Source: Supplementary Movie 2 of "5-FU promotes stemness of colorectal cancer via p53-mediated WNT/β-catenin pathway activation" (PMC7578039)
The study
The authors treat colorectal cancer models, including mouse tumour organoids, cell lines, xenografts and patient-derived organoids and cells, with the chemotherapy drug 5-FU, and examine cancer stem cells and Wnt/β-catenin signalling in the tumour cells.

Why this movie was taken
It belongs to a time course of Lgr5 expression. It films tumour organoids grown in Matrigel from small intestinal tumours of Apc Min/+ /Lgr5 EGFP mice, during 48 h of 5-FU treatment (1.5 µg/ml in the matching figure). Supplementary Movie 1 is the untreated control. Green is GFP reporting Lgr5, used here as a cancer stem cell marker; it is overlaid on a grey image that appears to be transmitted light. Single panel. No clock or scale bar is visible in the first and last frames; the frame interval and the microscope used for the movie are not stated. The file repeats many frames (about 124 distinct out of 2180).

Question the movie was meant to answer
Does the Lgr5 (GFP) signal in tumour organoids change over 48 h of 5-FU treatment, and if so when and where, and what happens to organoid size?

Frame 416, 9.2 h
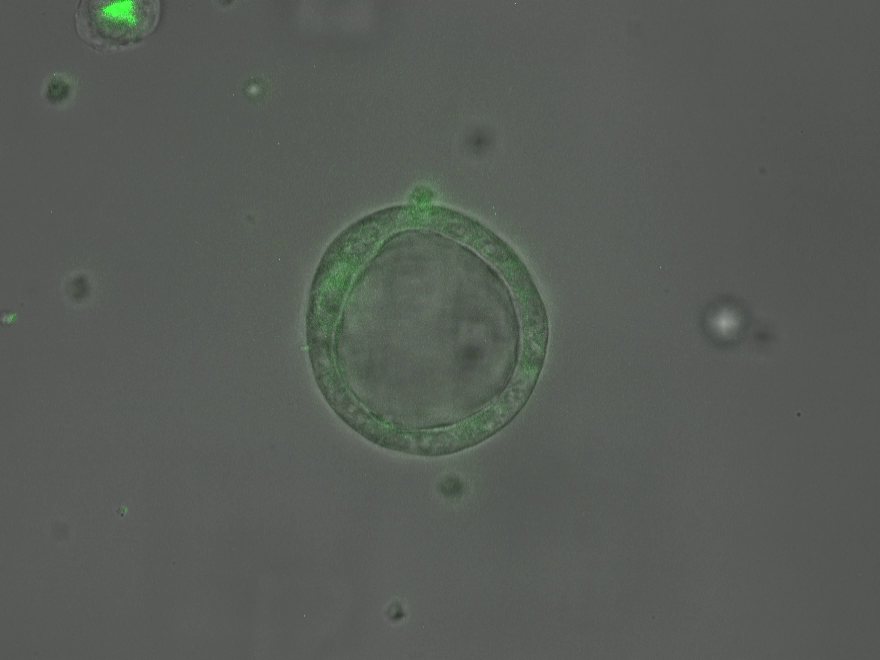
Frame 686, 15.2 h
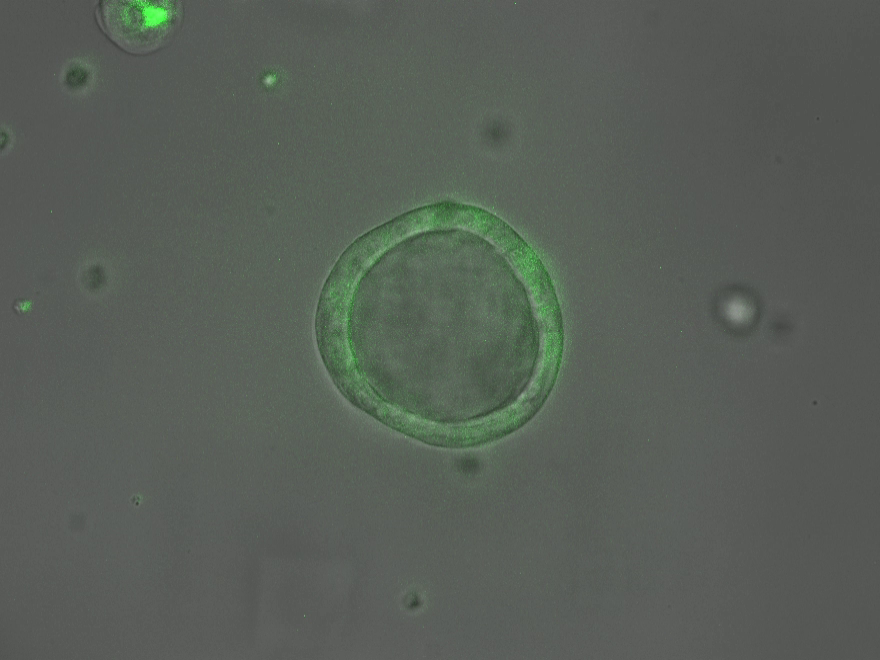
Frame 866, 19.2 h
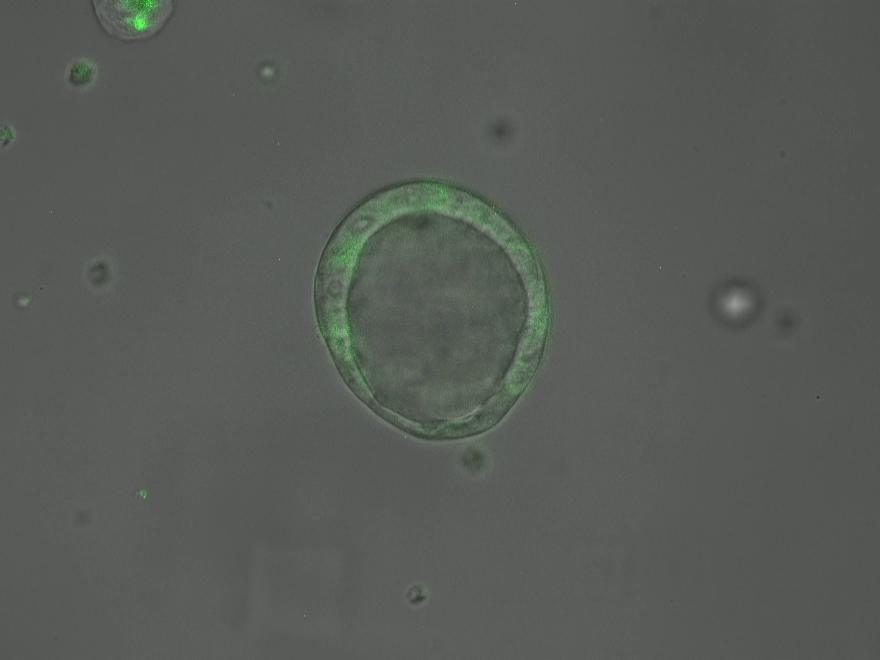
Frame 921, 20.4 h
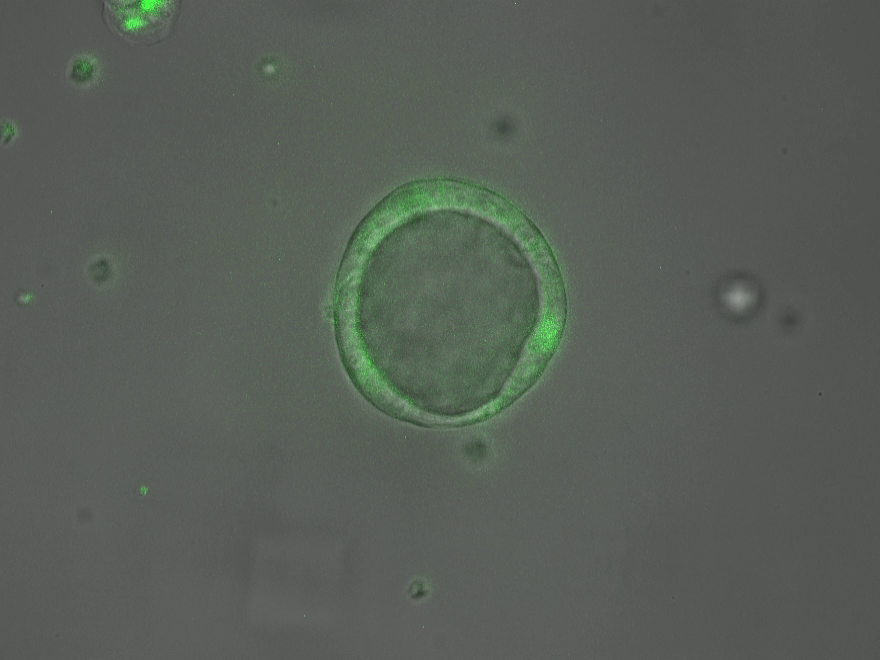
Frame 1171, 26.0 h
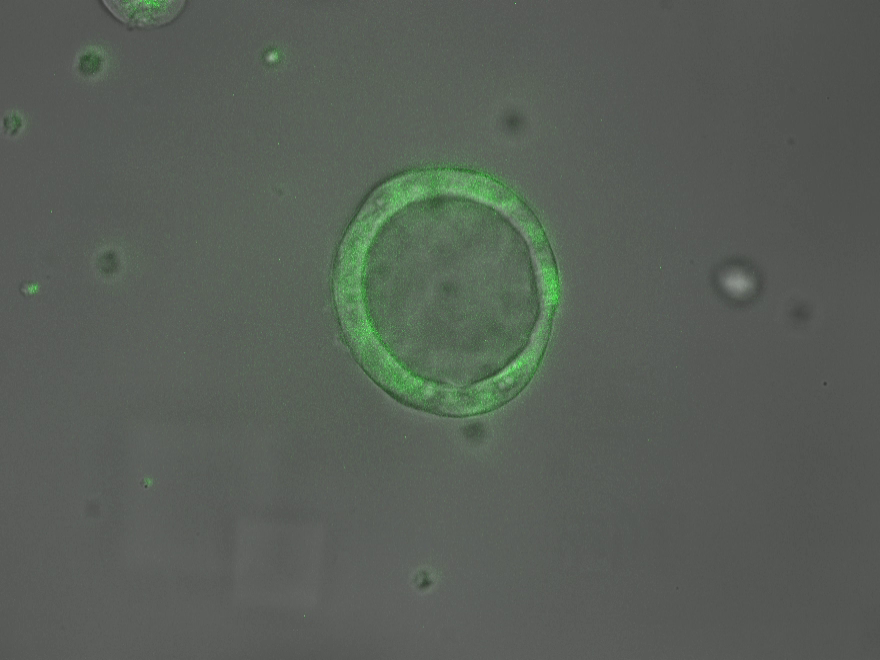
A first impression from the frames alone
Coordinated rotation slows in steps, roughly halving across each of two reversals, then loses a steady direction. The epithelium turns as a sheet in every phase, but more slowly each time. The notes record steps of about 60° in 0.4 h at 7.2-7.6 h and roughly 90° per hour near 9-12 h (clockwise). They then give about 30-50° per hour at 16-37 h (counterclockwise), about half that at 38-44 h (clockwise), and short alternating turns at the end. Rotation of epithelial cysts in Matrigel is known from other work, but the background does not mention it, and a stepwise decline under a replication-blocking drug is unexplained. Inference: each near-stop followed by reversal is a collective repolarisation, and drive weakens or basal drag rises each time, perhaps because cells enlarge, the matrix stiffens or polarity agreement is lost. Ageing on the stage or phototoxicity could do the same without 5-FU. Early speeds are the least certain because rotation is sampled coarsely and patches are faint.

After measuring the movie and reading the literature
Treated and untreated tumour organoids both rotate and slow
One mouse tumour organoid given 5-fluorouracil turns, reverses direction and appears to slow over two days, but the one untreated organoid filmed also turns and slows to a full stop, so these movies give no reason to blame the drug for the slowing.

What cannot be tested comes first: there is one organoid per condition, one focal plane and no inhibitor, so cause and true three-dimensional speed are open.

The hollow organoid in the 5-FU movie turns. With repeated frames removed (121 distinct images, 24 min apart) and the wall unwrapped, GFP patches form slanted bands while cells stuck outside stay put. In-plane speed is 90 deg/h clockwise at 8.4-11.2 h, 50 counterclockwise at 16-36 h and 22.5 clockwise at 38-43.6 h, with reversals near 15 and 37 h and brief alternations after 44 h. Each phase is about half the one before.

Several measurements limit this. The organoid accelerates within the middle phase, to 66 deg/h at 20-24 h, and changes gradually through reversals, so the decline is not stepwise. The first phase passes a random-rotation test in GFP but not in grey texture (p = 0.55), and nothing in the wall passes before 8 h; a drifting body in the lumen is the only support there. Except at 30-36 h, the wall pattern largely leaves the plane within 1.6 h, unlike the control from 12 h on. A tilting axis or out-of-plane movement may therefore account for part of the apparent slowing.

The control decides the drug question. The untreated organoid turns counterclockwise at 130 deg/h early, 50 at 8.4-11.2 h, 31 at 20-24 h, 7.5 at 30-36 h and zero by 38 h, while its pattern stays coherent. Its larger radius does not remove the decline: surface speed falls from about 456 to 0 px/h. At 20-24 h both organoids move at 140 px/h, and later the treated one is faster. Most of the control's slowing precedes contact with its neighbour at about 28-30 h. So 2 of 2 organoids slow, and a 5-FU-specific slowdown is not supported. A shared effect of time, maturation or imaging is the best inference, although the control grew 2.7-fold and the treated organoid hardly grew, so their causes may differ.

What remains different is direction: two sustained reversals in the one treated organoid, none in the one control. Mammary alveoli reverse in 5% of events, and a 2D paper cites reduced switching when division is blocked. At one organoid per arm this is a lead only.

The source paper uses the movies for GFP and growth and does not mention rotation in the text, Fig. 1, supplement or review file searched. Rotating gut and other organoids are published, so this is a new example of known behaviour.

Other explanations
Rivals overlap and need not sum to one.
1. Axis tilt or cells leaving the plane explains much of the treated decline (about 25%). For: the treated wall pattern is mostly lost from the plane within 1.6 h, unlike the control, and coherence is poor near the first reversal. Against: at 30-36 h it keeps its pattern and still turns at 47.5 deg/h, then visibly slows and turns back with bands continuous in the kymograph. It cannot explain the control, whose bands flatten to vertical with correlation 0.9. Needs z-stacks.
2. 5-FU weakens the drive (about 7% as the main cause). For: treated speed falls across phases. Against: the untreated organoid slows more and stops first. Needs replicates.
3. Growth or neighbour contact stops the control while something else slows the treated one (about 20%). For: 2.7-fold growth; contact at about 28-30 h. Against contact: speed was already down from 130 to 31 deg/h by 20-24 h, before the two touch. Against a pure radius effect: surface speed falls too.
4. Aliasing of early treated speed (under 10% at 9-12 h; open before 8 h). At 90 deg/h the shift is 36 deg per frame and the lumenal body moves the same way. Synthetic turns up to 140 deg/frame were recovered in over 90% of trials when 30% of variance was shared, but only 17-32% when 10% was, so failure before 8 h is uninformative.

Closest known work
Nearest: PMC6514079 (opened, passages): chicken embryo intestinal organoids in Matrigel; rotation was the most frequent movement. Same: gut epithelium rotating in Matrigel. Differs: no speed-time or reversal record in passages read; no tumour or drug.
PMC7903752 (opened, passages): pancreas and cholangiocarcinoma organoids; monolayer rotation tracked in 3D; neighbours in one culture may or may not rotate. Same: sheet rotation, organoid-to-organoid variety. Differs: no 48 h slowdown in passages read.
PMC10903482 (opened, passages): mammary alveoli rotate steadily, either handedness; reversal in only 5% of analysed events; cites jamming as density or adhesion rises. Same: rotation, rare reversals. Differs: tissue, no drug.
PMC9943890 (opened, passages): 2D T84 colonies; absolute angular speed falls to about zero with size; cites work in which mitomycin-C impairs rotation and direction switching. Same: colorectal cells, size-linked slowdown. Differs: 2D.
Left as new: one speed record each for a treated and an untreated Apc-Min tumour organoid, and reversals in the treated one.

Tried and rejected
Edge-threshold segmentation overestimated area; replaced by polar tracing. Rejected: treated Viterbi speeds before 8 h (below nulls); the 145 deg/h peak at 45-48 h (below null, contradicted by kymograph); lumenal-body angles that jumped to other features. My first reading that tilt was limited to 13-15 h was too narrow: the persistence test widened it, so observation and tilt odds were changed. Small neighbouring organoids were not tracked. Searches found no paper on 5-FU and organoid rotation; these cover openly licensed titles and abstracts only.

